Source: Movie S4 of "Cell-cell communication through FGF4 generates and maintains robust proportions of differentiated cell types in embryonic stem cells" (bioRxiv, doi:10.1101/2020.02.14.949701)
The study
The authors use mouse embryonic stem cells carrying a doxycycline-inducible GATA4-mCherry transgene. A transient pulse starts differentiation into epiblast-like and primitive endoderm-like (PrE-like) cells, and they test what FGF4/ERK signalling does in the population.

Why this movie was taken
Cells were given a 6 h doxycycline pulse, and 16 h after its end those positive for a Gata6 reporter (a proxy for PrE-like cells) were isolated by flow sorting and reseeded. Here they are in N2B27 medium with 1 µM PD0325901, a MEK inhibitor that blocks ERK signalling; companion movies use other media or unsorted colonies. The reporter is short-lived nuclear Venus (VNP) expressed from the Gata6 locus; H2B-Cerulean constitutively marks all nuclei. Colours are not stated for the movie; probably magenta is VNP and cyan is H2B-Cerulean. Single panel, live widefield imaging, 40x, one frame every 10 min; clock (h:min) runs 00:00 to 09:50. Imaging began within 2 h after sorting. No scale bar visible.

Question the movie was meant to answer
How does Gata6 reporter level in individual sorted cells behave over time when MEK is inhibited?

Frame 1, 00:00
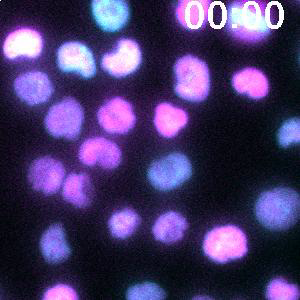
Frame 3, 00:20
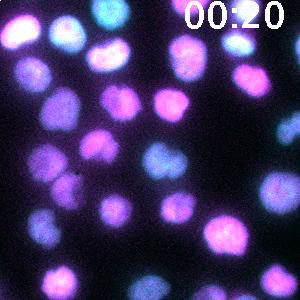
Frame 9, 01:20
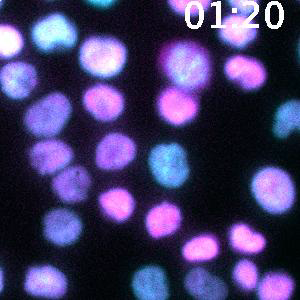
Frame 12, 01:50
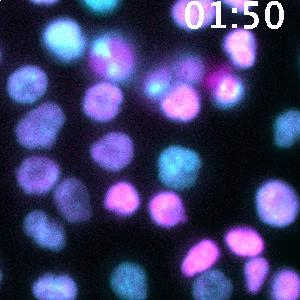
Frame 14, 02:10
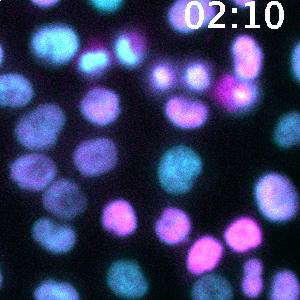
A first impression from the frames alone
Starting reporter balance seems to predict division timing: initially H2B-dominated cells mostly divide together at about 03:30-04:50. Seen: by my tracing, the central, oval, upper-left, lower-left and lower-centre-left cells start with low VNP relative to H2B-Cerulean. All reach mitosis in one window of about 1.5 h. Several initially VNP-rich small nuclei, including the lower-central pair, show no division over most of the movie. Another initially VNP-positive cell divides only near 07:40-07:50, after its VNP has fallen. Established: nuclear size and total H2B rise toward G2. Inference: part of the starting VNP spread may reflect cell-cycle phase, either because late-cycle nuclei dilute VNP and hold more H2B, or because Gata6 output differs with phase. It may also mean low-Gata6 cells cycle differently. There are exceptions: VNP-rich cells divide near 00:40 and 01:40-02:10.

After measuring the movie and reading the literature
Nuclear size foretells division better than Gata6 reporter
In one field of MEK-inhibited stem cells, 6 of the 8 nuclei with least Gata6 reporter relative to their nuclear marker divided at about 3 to 5 hours; the tight timing does not repeat in two companion movies, and starting nuclear size and nuclear-marker brightness order the divisions better, while raw reporter level shows no detectable effect.

The tests that would settle cause, a phase marker and full cycle lengths, cannot be run on these movies, and divisions were called by eye without blinding.

The first reader noticed that nuclei starting with little Gata6 reporter relative to H2B seem to divide together at 03:30-04:50. Following 24 founders confirms the named cells: they divide at 03:10, 03:50, 04:00, 04:20 and 04:40. Six of the eight lowest-ratio founders divide in that window against one of sixteen others; allowing any window, p = 0.005-0.015. The grouping also survives when cells are compared within size halves (p = 0.0075). It is absent as a tight window in the N2B27 and FGF4 movies.

Does starting reporter predict division more generally? Raw reporter does not: across three movies the higher-reporter cell divides first in 85 of 179 pairs (p = 0.76). In this movie neither raw reporter nor ratio orders all divisions, because reporter-rich cells divide before, within and after the window or not at all. Pooled, however, the lower-ratio cell divides first in 120 of 179 pairs (p = 0.02), and in the two companion movies alone in 54 of 72 (p = 0.017). So a loose tendency is there.

The stronger predictor is nuclear size: the larger nucleus divides first in 141 of 179 pairs (34 cells, 26 divisions, p<0.001). By 05:00, 7 of 8 large and 1 of 8 small nuclei had divided here, and 5 of 6 against 0 of 6 in N2B27. The FGF4 movie alone has only six usable cells and shows nothing significant. H2B intensity adds to size (p = 0.001); raw reporter does not (p = 0.57); the ratio drops to p = 0.14, though leaving out a single cell returns p = 0.0014.

My reading is that the starting colours carry cell-cycle information mainly through the H2B denominator and nuclear size, not through Gata6 output. That is inference. H2B also varies for other reasons: it is a randomly integrated transgene, and one dividing FGF4 cell nearly lacks it. Reporter dilution late in the cycle is not shown; reporter and nuclear area are uncorrelated here (rho 0.12), with negative but non-significant trends in the companions.

The source paper plots reporter traces in Fig. 5C without division times; Fig. S11, the searched text and supplement add none. Nuclear growth through the cycle is known (PMC6031432). A PrE-linked reporter tied to cycle length, also under PD03, is published for Hhex (PMC9417417). Whether Gata6 does the same stays open. Low interest.

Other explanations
A. VNP is diluted or made differently late in the cycle. Needs raw VNP to fall with nuclear size: S4 rho 0.12 (p = 0.66), S2 -0.46 (p = 0.13), S3 -0.37 (p = 0.47). Large VNP-bright S4 nuclei (areas 1402, 1422; R 203, 185) divide within 90 min. Not shown, weak effect possible. About 15%.

B. Low-Gata6 cells cycle faster, as known for Hhex-low ESCs (PMC9417417). Time to next mitosis from an unsynchronised start does not measure cycle length. Against: raw VNP null pooled. For: raw VNP trend in S2+S3 (50/72 pairs low-earlier, p = 0.07) and after the first 3 h in S4 (HR 0.46, p = 0.07; with area p = 0.18). About 15%.

C. Display, drift or bleaching artefact. Would not by itself sort cells by division time. H2B brightness is partly expression noise: random CAGS integration, and one VNP-bright dividing S3 cell has G 3. So R/G is a noisy Gata6 measure, but artefact alone does not explain the grouping. About 5%.

D. Spectral bleed-through: unlikely, since late nuclei have R near background and that S3 nucleus lacks H2B.

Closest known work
PMC9417417 (passages read), nearest on reporter versus cycle: mouse ESC time-lapse in NACL and PD03; Hhex-low cells divide faster than Hhex-high in both. Same: a PrE-linked reporter against division, same MEK inhibitor. Differs: Hhex, full cycle lengths, hundreds of cells. Left as new: only whether Gata6 behaves likewise, which these movies do not show.

PMC6031432 (passages read), nearest on what survives: projected nuclear area rises through the cycle in live HeLa and Rpe1. Same: area as cycle-age proxy. Differs: cell type. Left as new: nothing of principle.

PMC8602943 (passages read): published version of the source; no division-timing analysis found.

PMC5658514, PMC3973558 (openings only): ERK inhibition and G1 control in ESCs; cycle-dependent Nanog. Background.

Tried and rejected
My first draft said the ratio pattern does not repeat; tests run since show its direction does in pooled S2+S3, so that was narrowed. Other results: S4 R/G with area p = 0.57; S2+S3 R/G in Cox alone p = 0.14, with area p = 0.19, weaker than the pair test on the same cells. Integrated VNP (R x area) trends towards earlier division in S4 (0.69, p = 0.05-0.06), not pooled (p = 0.10). H2B intensity alone: S4 all cells p = 0.005, non-edge p = 0.05-0.09; S3 null (0.54, p = 0.82). Area in S4 frames 1-4, divided cells only: rho -0.57 to -0.76, p = 0.004-0.051; R/G rho 0.48, p about 0.11. Known-age daughters gave no clean ratio-versus-age rule because VNP falls everywhere in PD03. One sibling pair born near 00:50 keeps VNP near 200 for about 2.5 h; n = 1 pair, near saturation, not pursued. A small VNP-rich S4 cell that condenses at 01:30-01:50 and dying S2/S3 cells were excluded. Not run: blind scoring, S1 tracking, phase reporter.

